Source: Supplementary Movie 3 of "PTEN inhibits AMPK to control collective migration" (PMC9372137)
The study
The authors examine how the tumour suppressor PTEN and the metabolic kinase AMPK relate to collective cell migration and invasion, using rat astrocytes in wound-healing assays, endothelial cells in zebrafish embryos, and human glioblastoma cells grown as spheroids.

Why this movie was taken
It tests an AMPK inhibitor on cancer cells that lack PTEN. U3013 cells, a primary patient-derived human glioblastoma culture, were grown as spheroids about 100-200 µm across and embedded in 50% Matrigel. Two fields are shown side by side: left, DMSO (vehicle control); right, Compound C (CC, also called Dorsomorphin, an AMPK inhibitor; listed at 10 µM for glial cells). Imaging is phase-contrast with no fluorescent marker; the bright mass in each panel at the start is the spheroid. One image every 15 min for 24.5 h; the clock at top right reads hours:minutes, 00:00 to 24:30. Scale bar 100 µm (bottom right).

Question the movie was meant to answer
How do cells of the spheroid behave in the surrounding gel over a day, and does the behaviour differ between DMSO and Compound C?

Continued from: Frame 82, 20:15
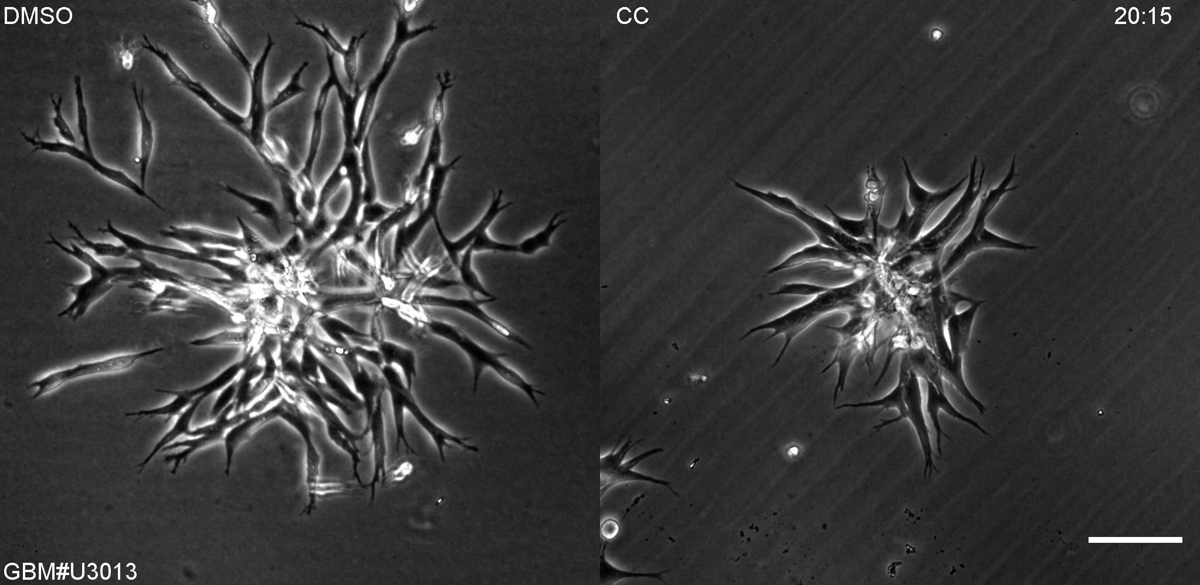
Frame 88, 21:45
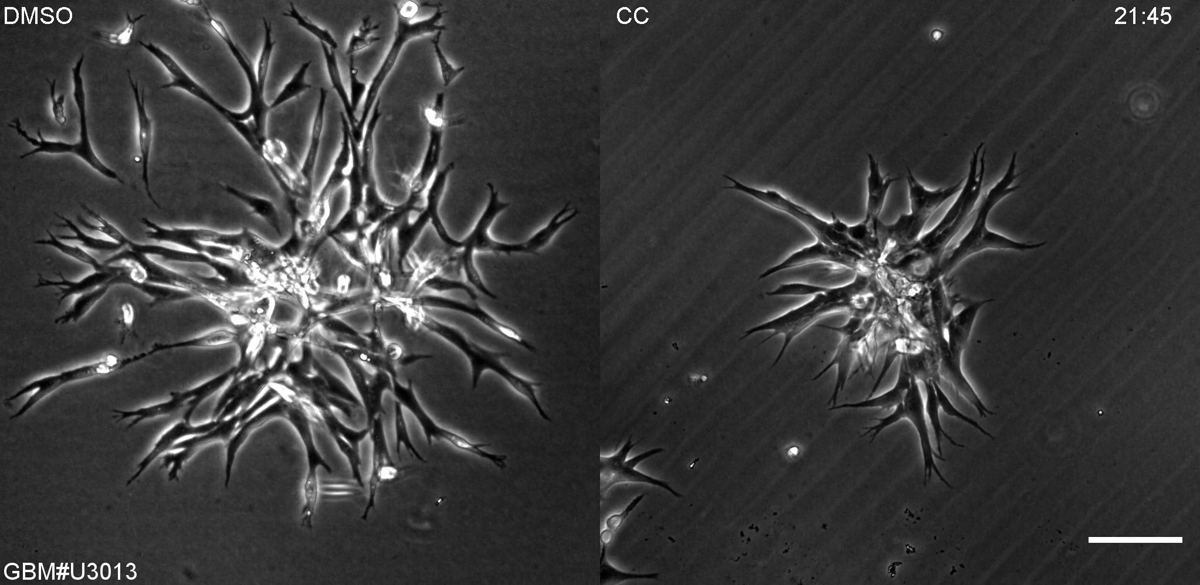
Control cells continue to trade places between single and connected invasion. The strand freed by 18:30 advances about 35 µm, and by 21:15 a thin process from the spheroid has reached its rear, probably along the same track. A body near that junction rounds by 21:30 and looks paired by 21:45, probably dividing. On the far side, a leader breaks from its strand and moves outward while a bright, rounded cell comes to lie near its former position. Elsewhere a detached forked cell draws its rear in. Release, following and division thus go on together in the same network.

Under Compound C, the stacked bodies flatten and extend a forked front by about 21:00, supporting division. Two more rim cells round between 20:30 and 20:45: one is two separate bodies at 21:15, a probable division, and the other pinches in the middle at 21:00 and is lobed at 21:15, so it may have divided too. Both flatten by 21:30. Most fronts gain only about 10-15 µm and none detaches: adhesion, division and re-spreading still work, while sustained advance and release remain limited.

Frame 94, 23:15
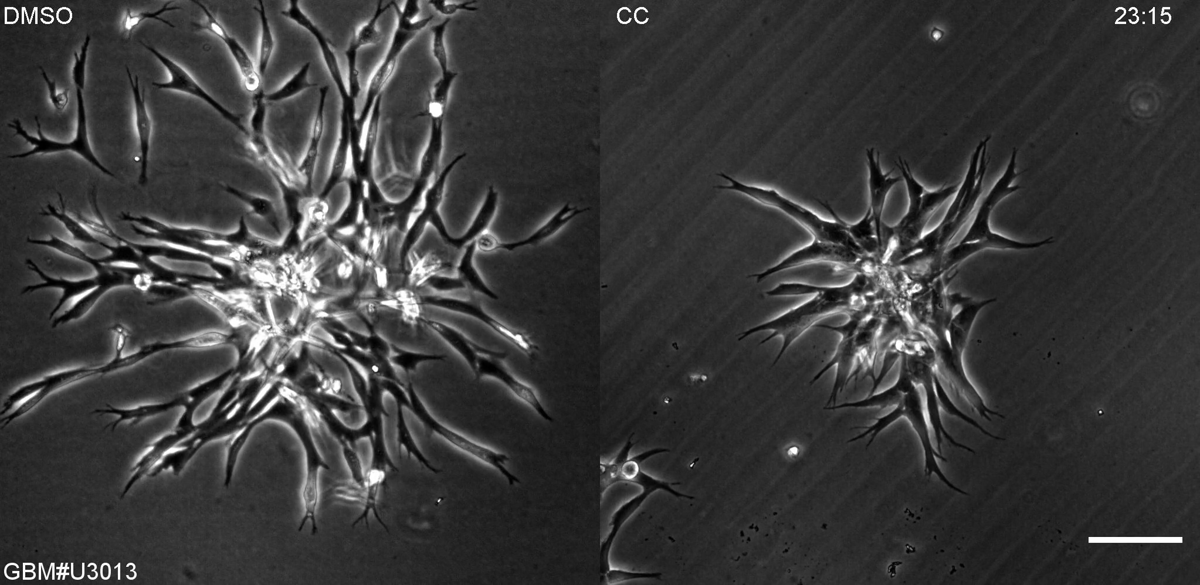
Control cells are now reshaping and dividing within their strands more than extending them, since many leaders have already reached the field edge. The paired body at the junction noted at 21:45 flattens by 22:00 and the strand is continuous again, which supports a division that left it intact. Between strands close to the original mass, another cell is round with a central bar at 23:00 and splits into bright bodies by 23:15, probably mitosis. A cell at the base of the branched strand is a ring by 22:15 and a lobed cluster by 23:00, perhaps dividing; one farther out on that strand rounds by 23:00, and one at a fork on the smaller lobe's side rounds at 23:15, their outcomes still open. Among the strands on the first released cell's side, one cell stays round throughout without resolving daughters, so mitosis is uncertain there. An isolated rounded cell nearby has touched the strand below it with a thin process by about 22:30 and then lengthens along it. A free spindle cell draws in its tail by about 25 µm while its front barely moves, showing that rear retraction need not be matched by advance.

Under Compound C, most fronts gain only about 5-15 µm, one nearly 20 µm, and still none detaches: creeping extension persists without release.

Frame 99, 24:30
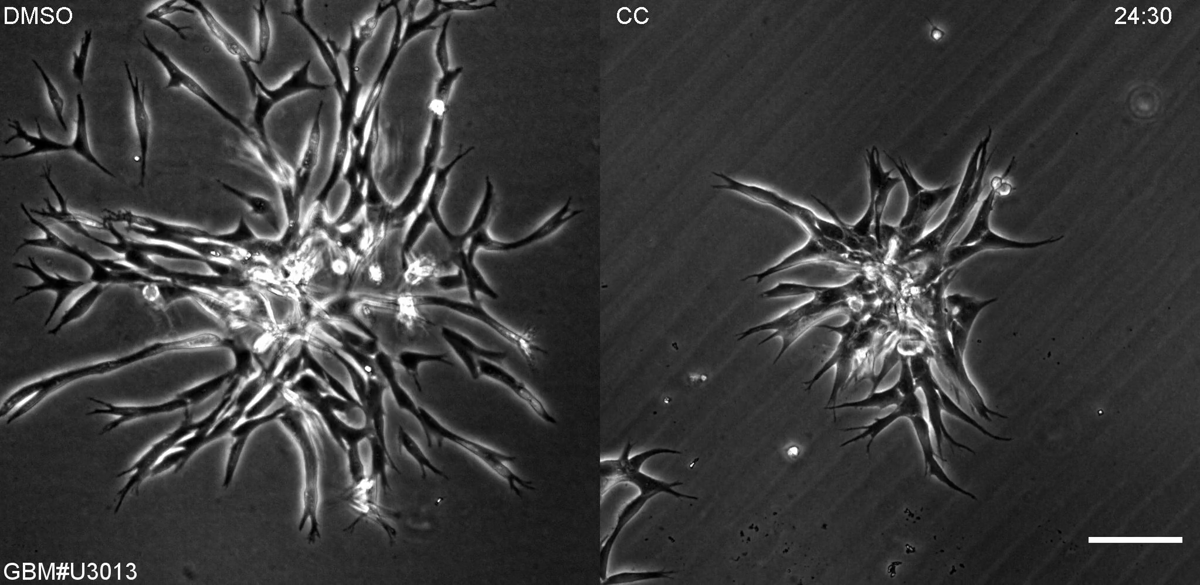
Control cells end the day dividing within their network while its edge keeps spreading. The fork cell that rounded at 23:15 on the smaller lobe's side becomes several bright lobes by 24:00 and flattens by 24:15. A neighbouring strand's tip cell rounds at 23:45, turns lobed at 24:15 and has re-spread by 24:30. Both are probable divisions. The round cell on the branched strand re-spreads by 23:30 without clearly separate daughters. Among the free cells beyond the convex side, an isolated round cell becomes a spindle and a long process separates from its forked neighbour. Near the first released cell's track, the round cell that had touched a strand moves down its own process and disappears into that strand, so release and rejoining continue. Free fronts gain up to about 25 µm.

Under Compound C, fronts gain about 5-12 µm. A cell well out on a process rounds by 24:00 and looks double by 24:30, so mitosis is not confined to the core. None has visibly detached in 24.5 h, yet tips reach roughly 240 µm from the centre, against at least 360 µm in the control, truncated by the field. With Compound C, invasion was slower and no release was seen although protrusion and division continued, but one spheroid each, different starting sizes and off-target kinases leave AMPK's role unproven.

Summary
The spheroid's cells invade Matrigel by anchoring thin processes, moving their bodies along them and then freeing their rears. Actin, integrins and actomyosin probably drive these steps but are unlabelled. Both compact groups (00:00) protruded within an hour, and forked processes had thickened into trunks by 04:30. Control cells elongated into connected strands by 07:00. The first probably separated around 09:45 to 10:15, and by 15:00 several were detached or nearly so, some followed by strands. From then on they broke and remade contacts, divided within strands (probable from 18:00 onward), and reached the field edge by about 20:15. By 24:30 the original mass had become an open, branching network with free cells beyond it.

Cells under Compound C began similarly but advanced more slowly from about 07:00, on smoother, pointed processes. Their core loosened around 13:15, later than in the control. About eight probable divisions between 15:00 and 24:30, most followed by visible re-spreading, showed continued viability, yet no cell visibly detached.

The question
The movie answers the behavioural question partly. Cells invade in both conditions, but control cells spread farther and release single cells, whereas treated cells remain joined to their mass. At 04:30 both protrude; 15:00 and 20:15 show the divergence; at 24:30 control tips reach at least 360 µm from the centre, against about 240 µm under Compound C. Starting radii of roughly 70 and 45 µm account for only part of this gap, and fronts also advanced more slowly under the drug. However, there is one spheroid per condition, and the treated one probably had fewer cells. The movie cannot assign the effect to AMPK, because Compound C inhibits other kinases (PMC3454318).

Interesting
Treated cells lost many forks and developed smooth, pointed processes with broad bases, clearest at 15:00. The drug may alter actin branching or contractility at the front. I am fairly confident of the shape change, not its cause. Live actin and myosin reporters, traction measurements and AMPK knockout would test it.

Control cells released, then followed or rejoined others, often along nearly the same line (15:00 to 21:45). Leaders may leave tracks in the gel, or followers may sense them directly. I am moderately confident, since overlap in depth can mimic contact. Labelled matrix, 3D imaging and laser removal of leaders would distinguish these.

Dividing cells appeared to stay within strands, and one leader's front stalled while it rounded (about 19:15 to 20:15); a treated front likewise slipped back as its cell rounded (17:30). Division may briefly pause invasion while supplying followers. Confidence is fairly high where a bar or cleft appears within an hour of rounding (18:00 to 18:45 in both conditions), but low for long-lasting bright balls, which focus and rear retraction also produce: one lead cell balled up and lengthened repeatedly from 08:30 without dividing. A nuclear or cell-cycle reporter, with division blocked, would test this.

